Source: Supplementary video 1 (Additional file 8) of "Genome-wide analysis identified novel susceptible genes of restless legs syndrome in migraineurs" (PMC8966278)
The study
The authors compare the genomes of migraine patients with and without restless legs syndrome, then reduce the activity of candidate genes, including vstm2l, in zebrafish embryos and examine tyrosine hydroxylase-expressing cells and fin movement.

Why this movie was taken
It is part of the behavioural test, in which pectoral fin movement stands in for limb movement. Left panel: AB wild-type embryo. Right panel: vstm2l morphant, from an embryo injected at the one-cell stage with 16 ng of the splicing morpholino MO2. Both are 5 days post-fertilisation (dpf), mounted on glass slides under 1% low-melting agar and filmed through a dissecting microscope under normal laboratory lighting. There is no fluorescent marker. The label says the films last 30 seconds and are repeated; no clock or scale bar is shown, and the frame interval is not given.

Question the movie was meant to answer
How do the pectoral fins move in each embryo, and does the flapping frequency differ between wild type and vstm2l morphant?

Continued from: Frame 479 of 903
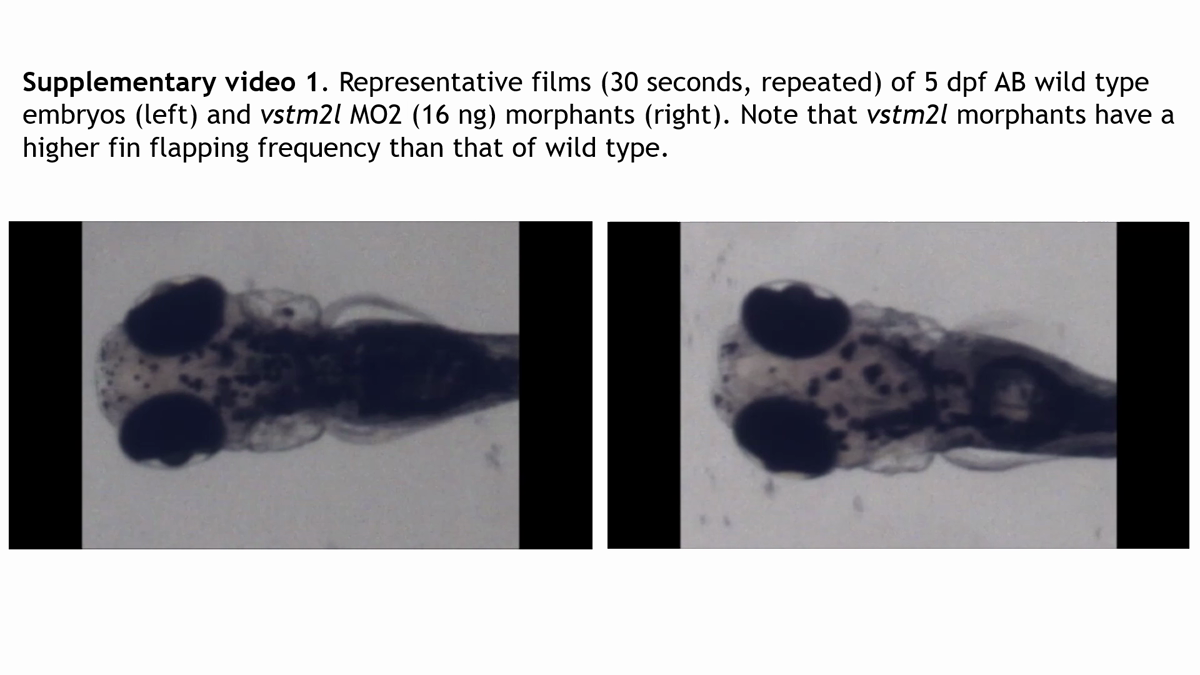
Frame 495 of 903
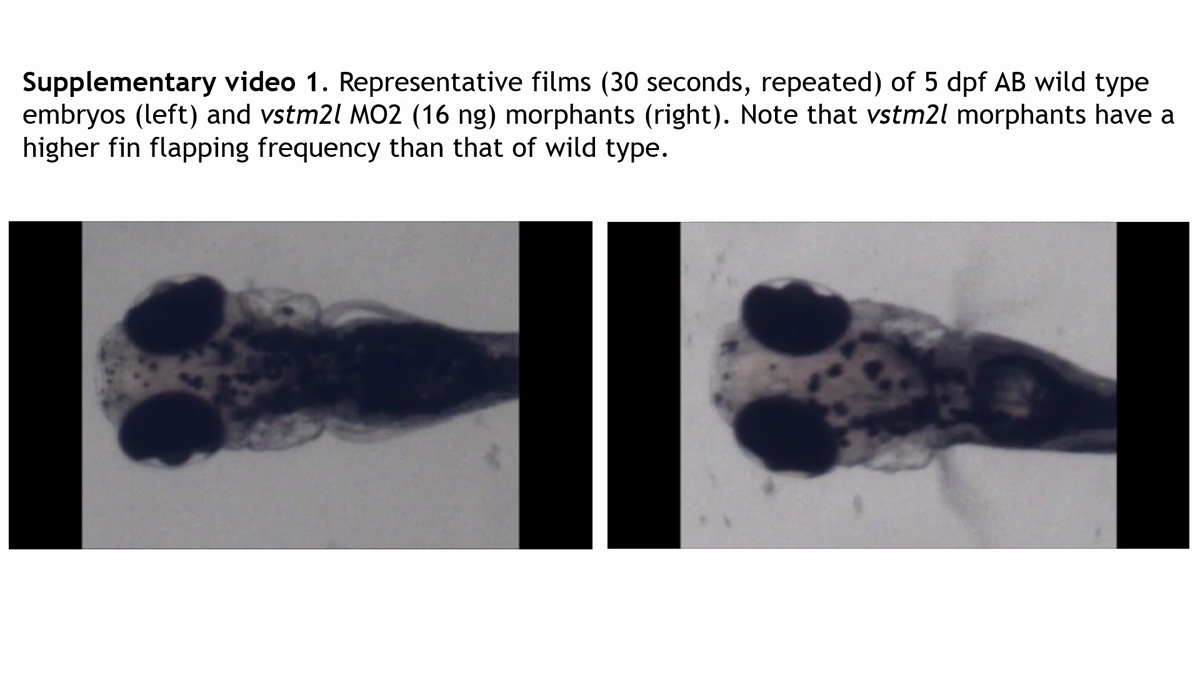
The morphant's fin circuit pauses, then fires a fast abduction on both sides. Both fins stay at the flanks from frame 479 through 491, yet by 493 both stand out near a right angle, still smeared at 495. The outward swing therefore takes no more than two frames, much less than the slow final settling, as expected if abductor muscle actively powers it while passive recoil helps finish the return. Left and right again start together, supporting a shared command.

The blurred fins show two faint limbs at different angles, so each blade probably sweeps a wide arc within one exposure, unless the video conversion blended frames. Larval fins are known to beat near 30 Hz (PMC4097112), so each outward episode could hide several beats, and my counts are counts of episodes, not beats.

The wild type's arched fin flattens back to its usual shallow curve by 483 and both fins then rest. The quick rise and fall mark the arch at 479 as a small active stroke; the shallow curve that remains is its resting posture.

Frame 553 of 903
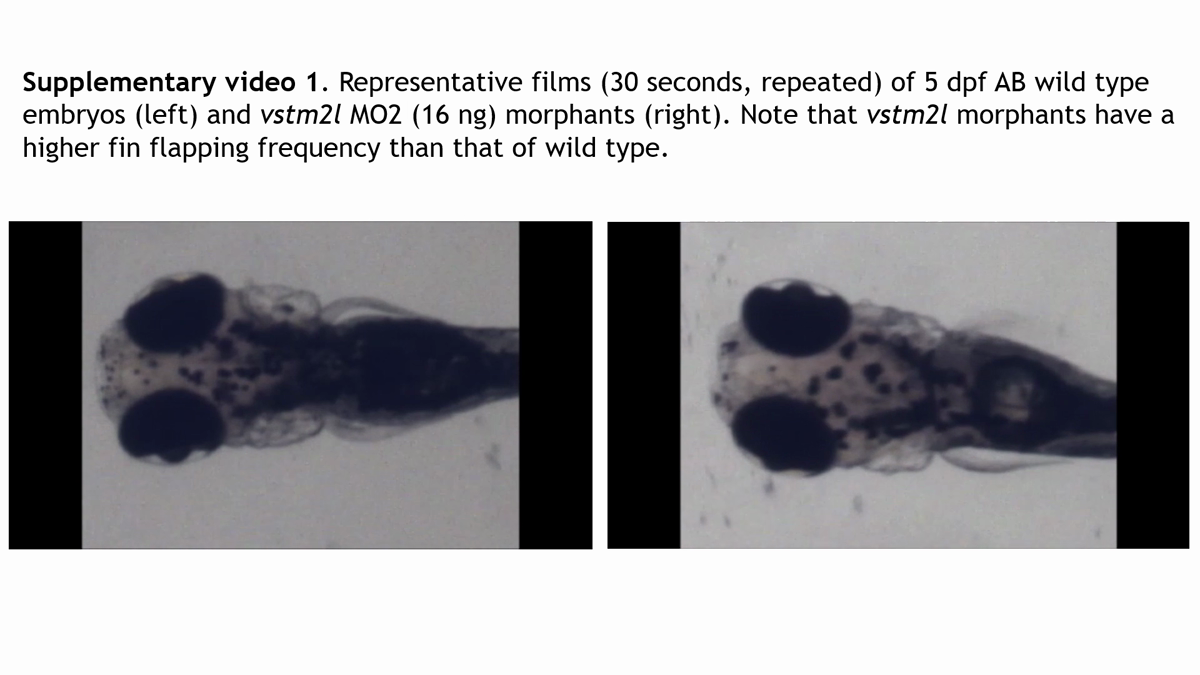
The morphant's fin circuit fires three episodes, on both sides each time. The fins are out at frames 493–499, drop back close to the flanks at 501–503, open again at 505–515, rest, and open once more at 541–547 before the sharper fin settles toward 553. The gap at 501–503 is the shortest yet, too short for the sharper fin to settle, so a new command can arrive before the slow recoil is finished. Counting only fully settled folds would miss such restarts.

At 513 the sharper fin is swept back while its partner stands out, so the shared command probably permits some phase offset between sides. Its outer blade curves tailward in several of these frames, probably because the flexible fin bends against water as muscles move its base. Modelling of larval fins suggests such bending helps stir fluid along the body (PMC4097112).

The wild type strokes twice with one fin. It lifts off the flank at 507 and is back by 509; at 541 it swings well clear of the body, its widest one-sided stroke so far, and is nearly closed by 543. The partner stays folded, so one abductor pool can fire almost alone.

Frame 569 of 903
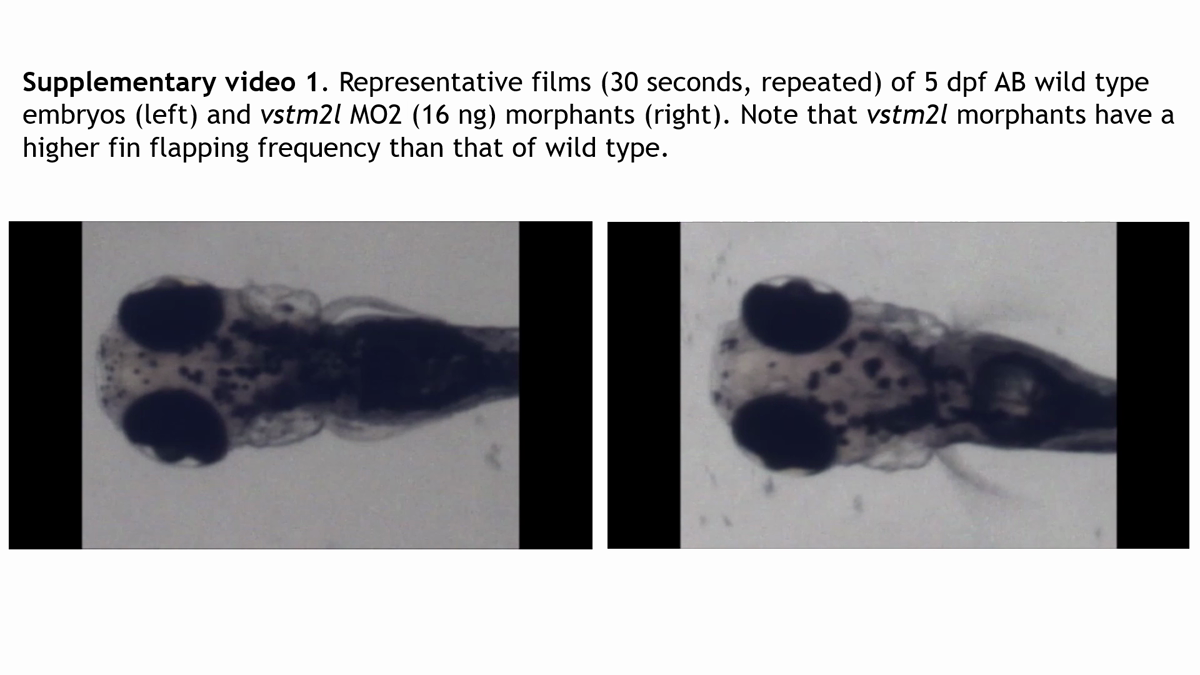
The morphant's fin circuit rests briefly, then launches both fins again. The sharper fin holds a nearly settled fold through frame 561, yet by 565 both fins are widely abducted, repeating the fast, shared start seen earlier. By 569 both are swept partly back but still blurred, consistent with adductors taking over, although another beat within the episode is possible.

The wild type turns both eyes together between 561 and 567, through about 20 degrees, another movement resembling a conjugate saccade. Its fin moves with the turn: one fin bows off the flank at 563, frees its tip at 565 and is almost closed by 569, while its partner barely moves. Its abductors therefore act weakly on one side, as in the small strokes before.

This is the fourth wild-type gaze shift to coincide with a fin movement, after those at 85, 311 and 425, against one turn near 171 without any. A linked drive to gaze and fins is now a reasonable inference for this animal, though many strokes occur with the eyes still. The wild type's stroke is again small and short beside the morphant's.

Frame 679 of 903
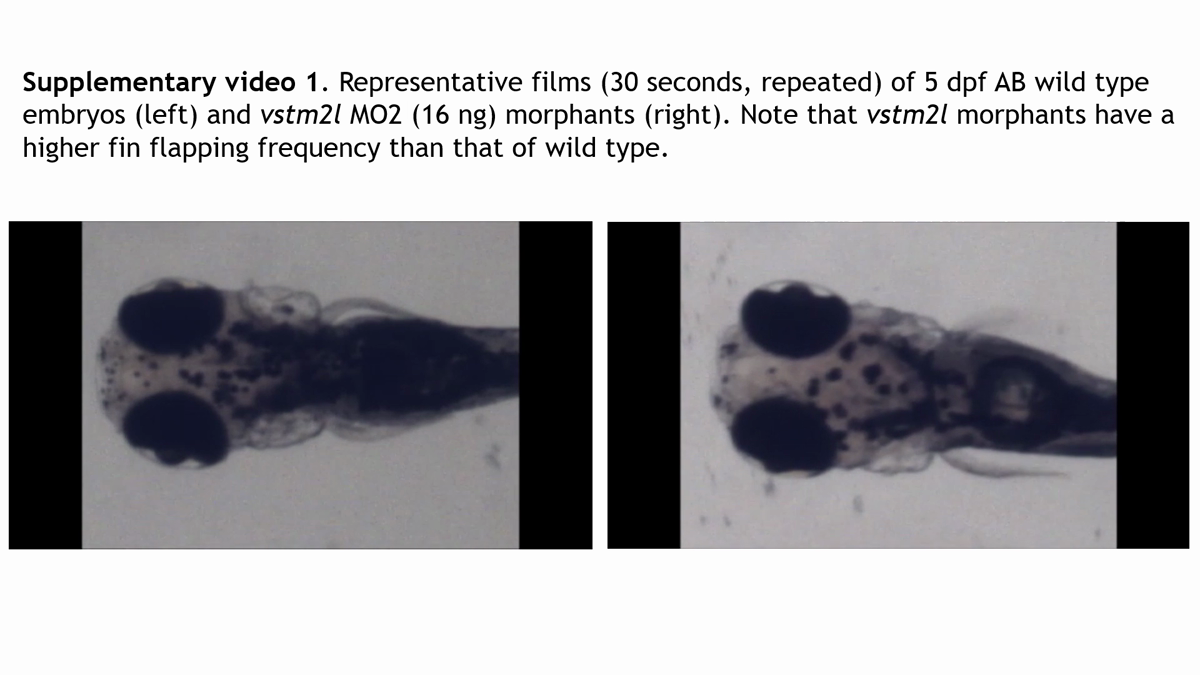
The morphant's fin circuit closes the current episode by frame 573, then fires three more. Its fins are out at 601–607, at 625–641 and at 665–677, and folded between, so these are separate episodes and not one long bout. The middle one lasts about 17 frames, the longest so far, and the fins change angle repeatedly within it, as expected if several beats follow one command. At 679 the sharper fin is crisp with its tip off the body, in the slow settling phase of the stroke that has just ended.

At 643 and 677 the fainter fin is back while the sharper one still trails, whereas at 207 the sharper one returned first. Neither side therefore leads consistently, and small offsets within a shared command, or body roll, explain this better.

The wild type moves little: one fin shifts slightly near 599 and lifts its tip clear of the flank at 649, sinking back over the next frames while its partner stays folded. Its eyes hold their pose. It is quieter here than in the preceding intervals, and the contrast in time spent flapping widens.

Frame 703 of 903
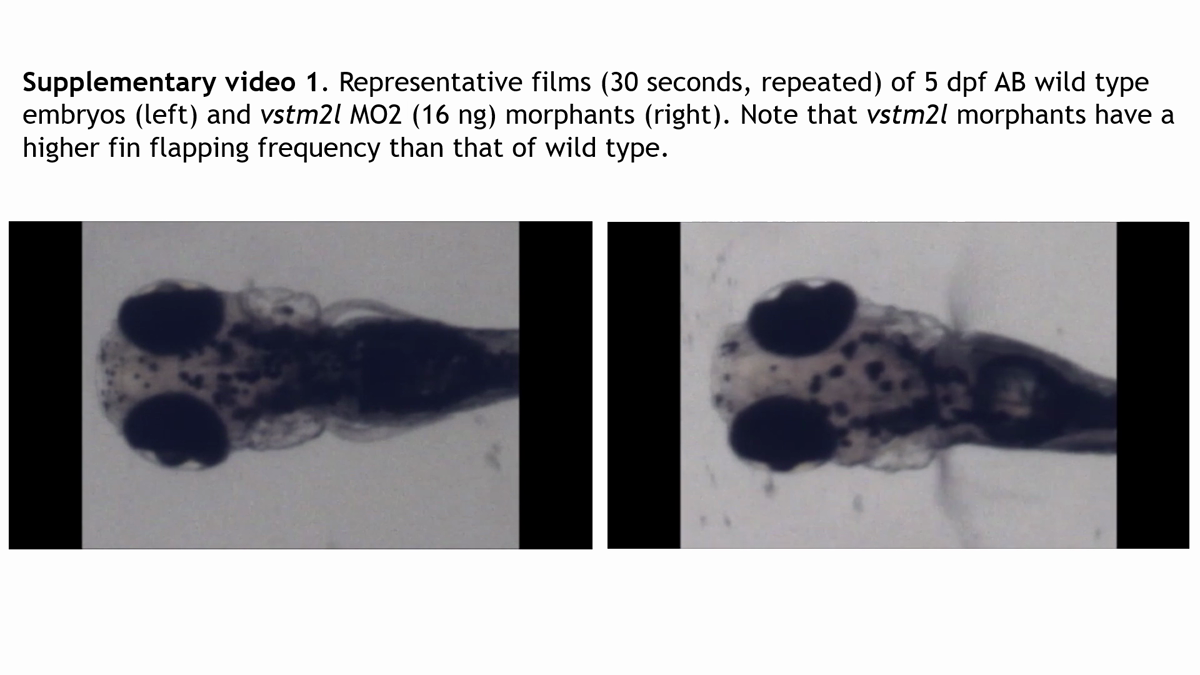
The morphant's fin circuit rests while the sharper fin finishes folding, then drives both fins out together. That fin's tip draws in from frame 679 to about 691, the slow recoil that follows each episode, and the fin stays settled through 699. At 701 both fins are out and by 703 both stand near right angles to the body, smeared by motion, so abduction again takes no more than about two frames.

Both morphant eyes also rotate in the same sense between 699 and 703, by about 15 to 20 degrees, resembling a conjugate saccade. Its two earlier eye turns, at 121 in one eye and at 443 in both, likewise fell on the first frames of a fin episode. Every gaze shift seen in this animal has thus come with a fin command, which supports a shared or linked hindbrain drive. The link is loose in the other direction, since most episodes begin with the eyes still, and with three cases chance overlap remains possible.

The wild type's fins and eyes hold their pose.

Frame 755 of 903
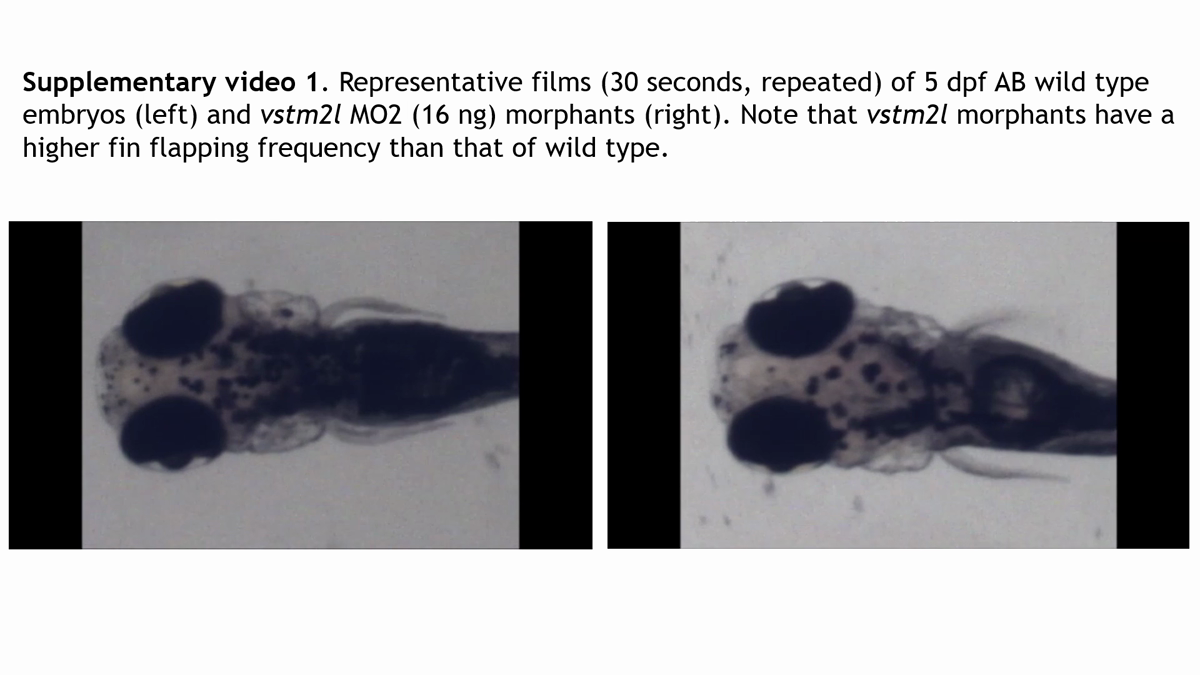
The wild type's fin circuit fires its strongest two-sided stroke. Its fins stay folded through frame 747, bow outward together at 749, and at 751 both are swung off the body, one of them at roughly 45 degrees. By 753–755 they are sinking back along the flanks with their tips still free. Both abductor pools were therefore recruited together, as at 363, and the whole stroke took about six frames.

The morphant's fins, wide open at 703, are back at the flanks by 709 and rest through 737. Both are then out and blurred from 739 to 753, one of its longer episodes, and only partly returned at 755.

The wild type's eyes turn together at about 705–713, by nearly 30 degrees, with no fin movement. A tiny shift of one fin follows near 723, and the eyes hold their gaze during the stroke at 749. Gaze and fins can therefore act separately, as they did near 171, so any link between them is loose. The morphant still spends far more time flapping, although the wild type can make a full stroke.

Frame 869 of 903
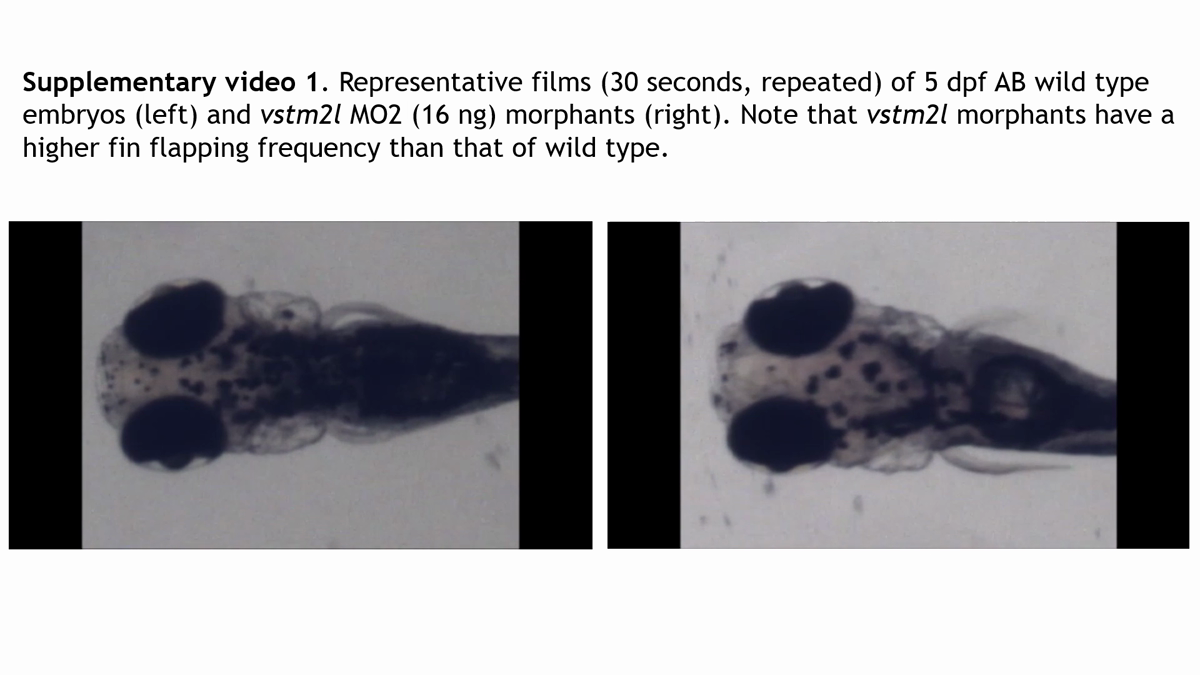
The morphant's fin circuit keeps firing separate episodes, each followed by a full return. After the fins close at 755–757, both are out at frames 771–779, 791–795, 815–823 and 853–867. The folded rests between them last roughly 10 to 30 frames, and the last episode is again one of the longest. Wherever the sharper fin's tip stands off the body, as at 831 and 869, an episode has just ended, so this shape marks the slow settling phase and not a weak stroke of its own. The fins open together each time, and their changing angles within an episode suggest more than one beat.

The wild type's lifted fins are back close to the flanks soon after 755, and then neither its fins nor its eyes move for about 100 frames, its longest quiet spell. Its two-sided activity was therefore brief.

The morphant's excess reflects episodes that are longer, wider and more frequent than the wild type's strokes. Whether each beat is also faster remains unmeasured, and one animal per group cannot show that vstm2l loss is the cause.

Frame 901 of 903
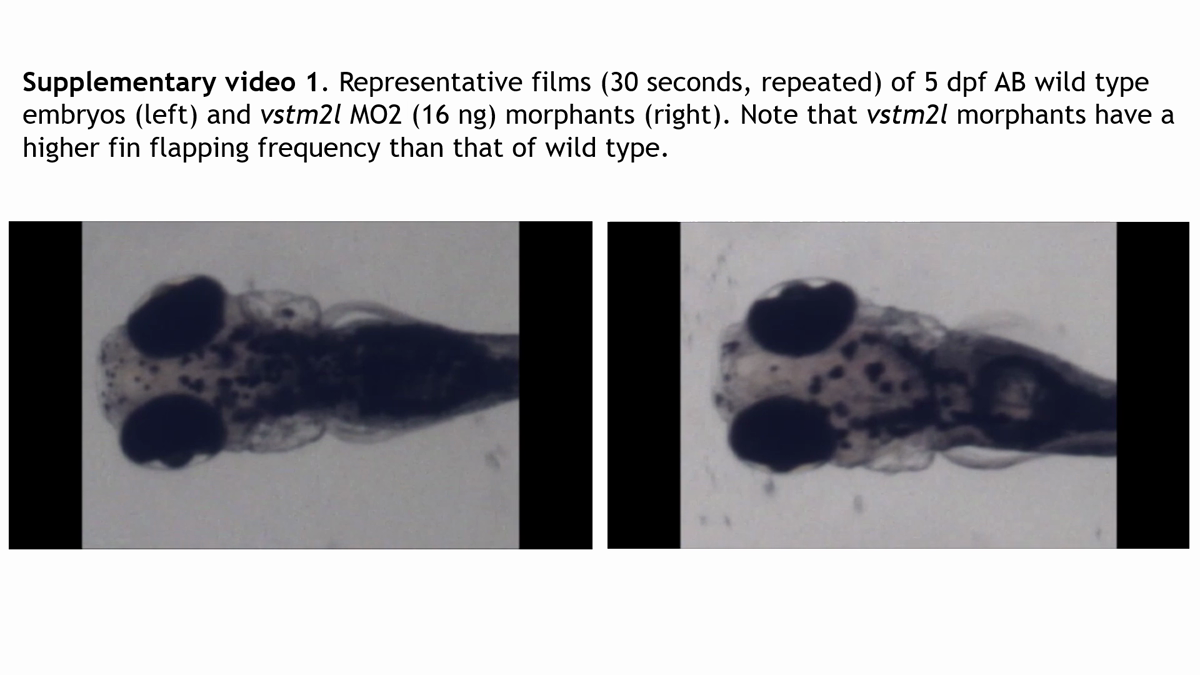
The morphant's fin circuit falls quiet at the end of the film. Its last episode has just ended, and the sharper fin, whose tip stood off the body at frame 869, draws in and lies rounded against the flank by 901. No abduction occurs in between, so the slow closure is probably fading muscle tone and elastic recoil. The morphant's activity therefore includes real pauses and is not continuous beating.

The wild type turns its gaze between about 871 and 879, mainly with one eye, and its fins bow slightly off the flanks at 877–879 before settling. This is a small movement, but it makes five of seven wild-type gaze shifts accompanied by fin movement, against two without. Gaze and fins thus seem loosely linked in this animal.

Across the film, the morphant makes 27 separate flapping episodes and the wild type about 19 movements, several of them barely visible. The larger difference is in duration and reach: the morphant's fins are out in roughly 28% of frames, the wild type's in about 5%. This pair fits the caption, but cannot show whether dopaminergic cells are involved.

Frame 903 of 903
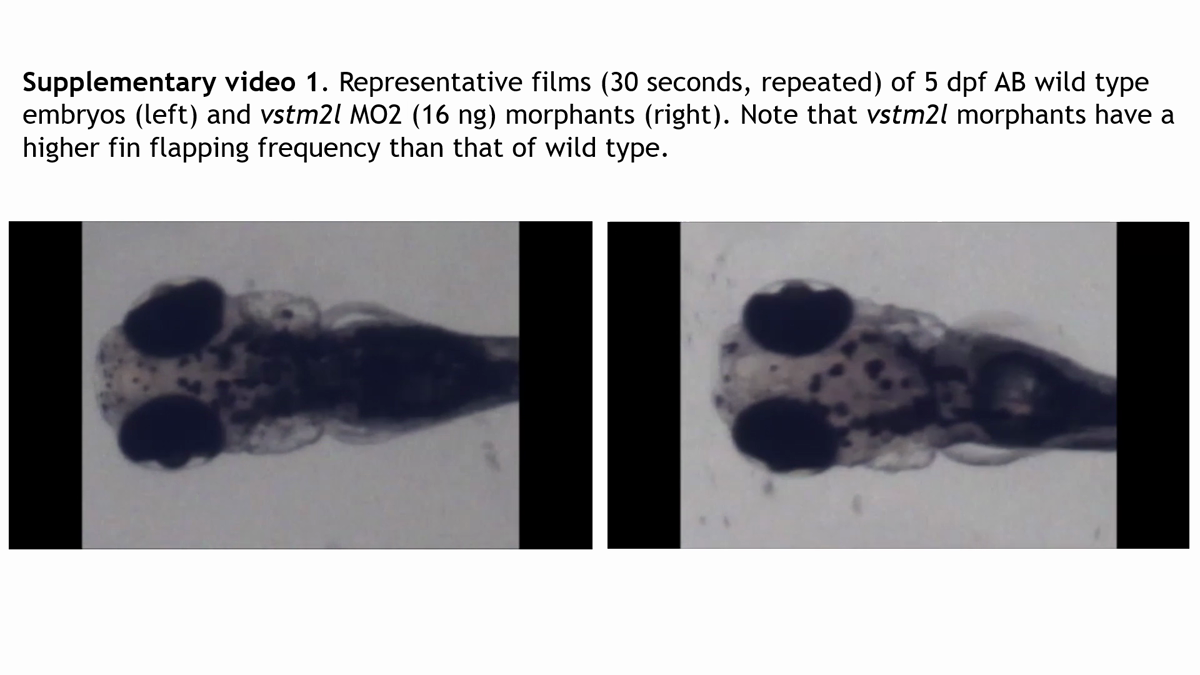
Neither animal's fin circuit fires in these last two frames, so the film closes with both in a pause. The wild type's fins stay close to the flanks, the morphant's sharper fin stays rounded against its body, and the fainter one keeps its resting stance.

The morphant's eyes and trunk and the wild type's body all change position at the same moment. On its own this would look like a saccade and a twitch, but both panels now match the first frame, so the repeated clips have restarted here and nothing biological happened.

The conclusion stands: this morphant's fin motor system is active more often than this wild type's and, above all, for longer and over a wider arc. Beat rate within episodes, the role of vstm2l and any dopaminergic mechanism need replicate animals and other measurements.

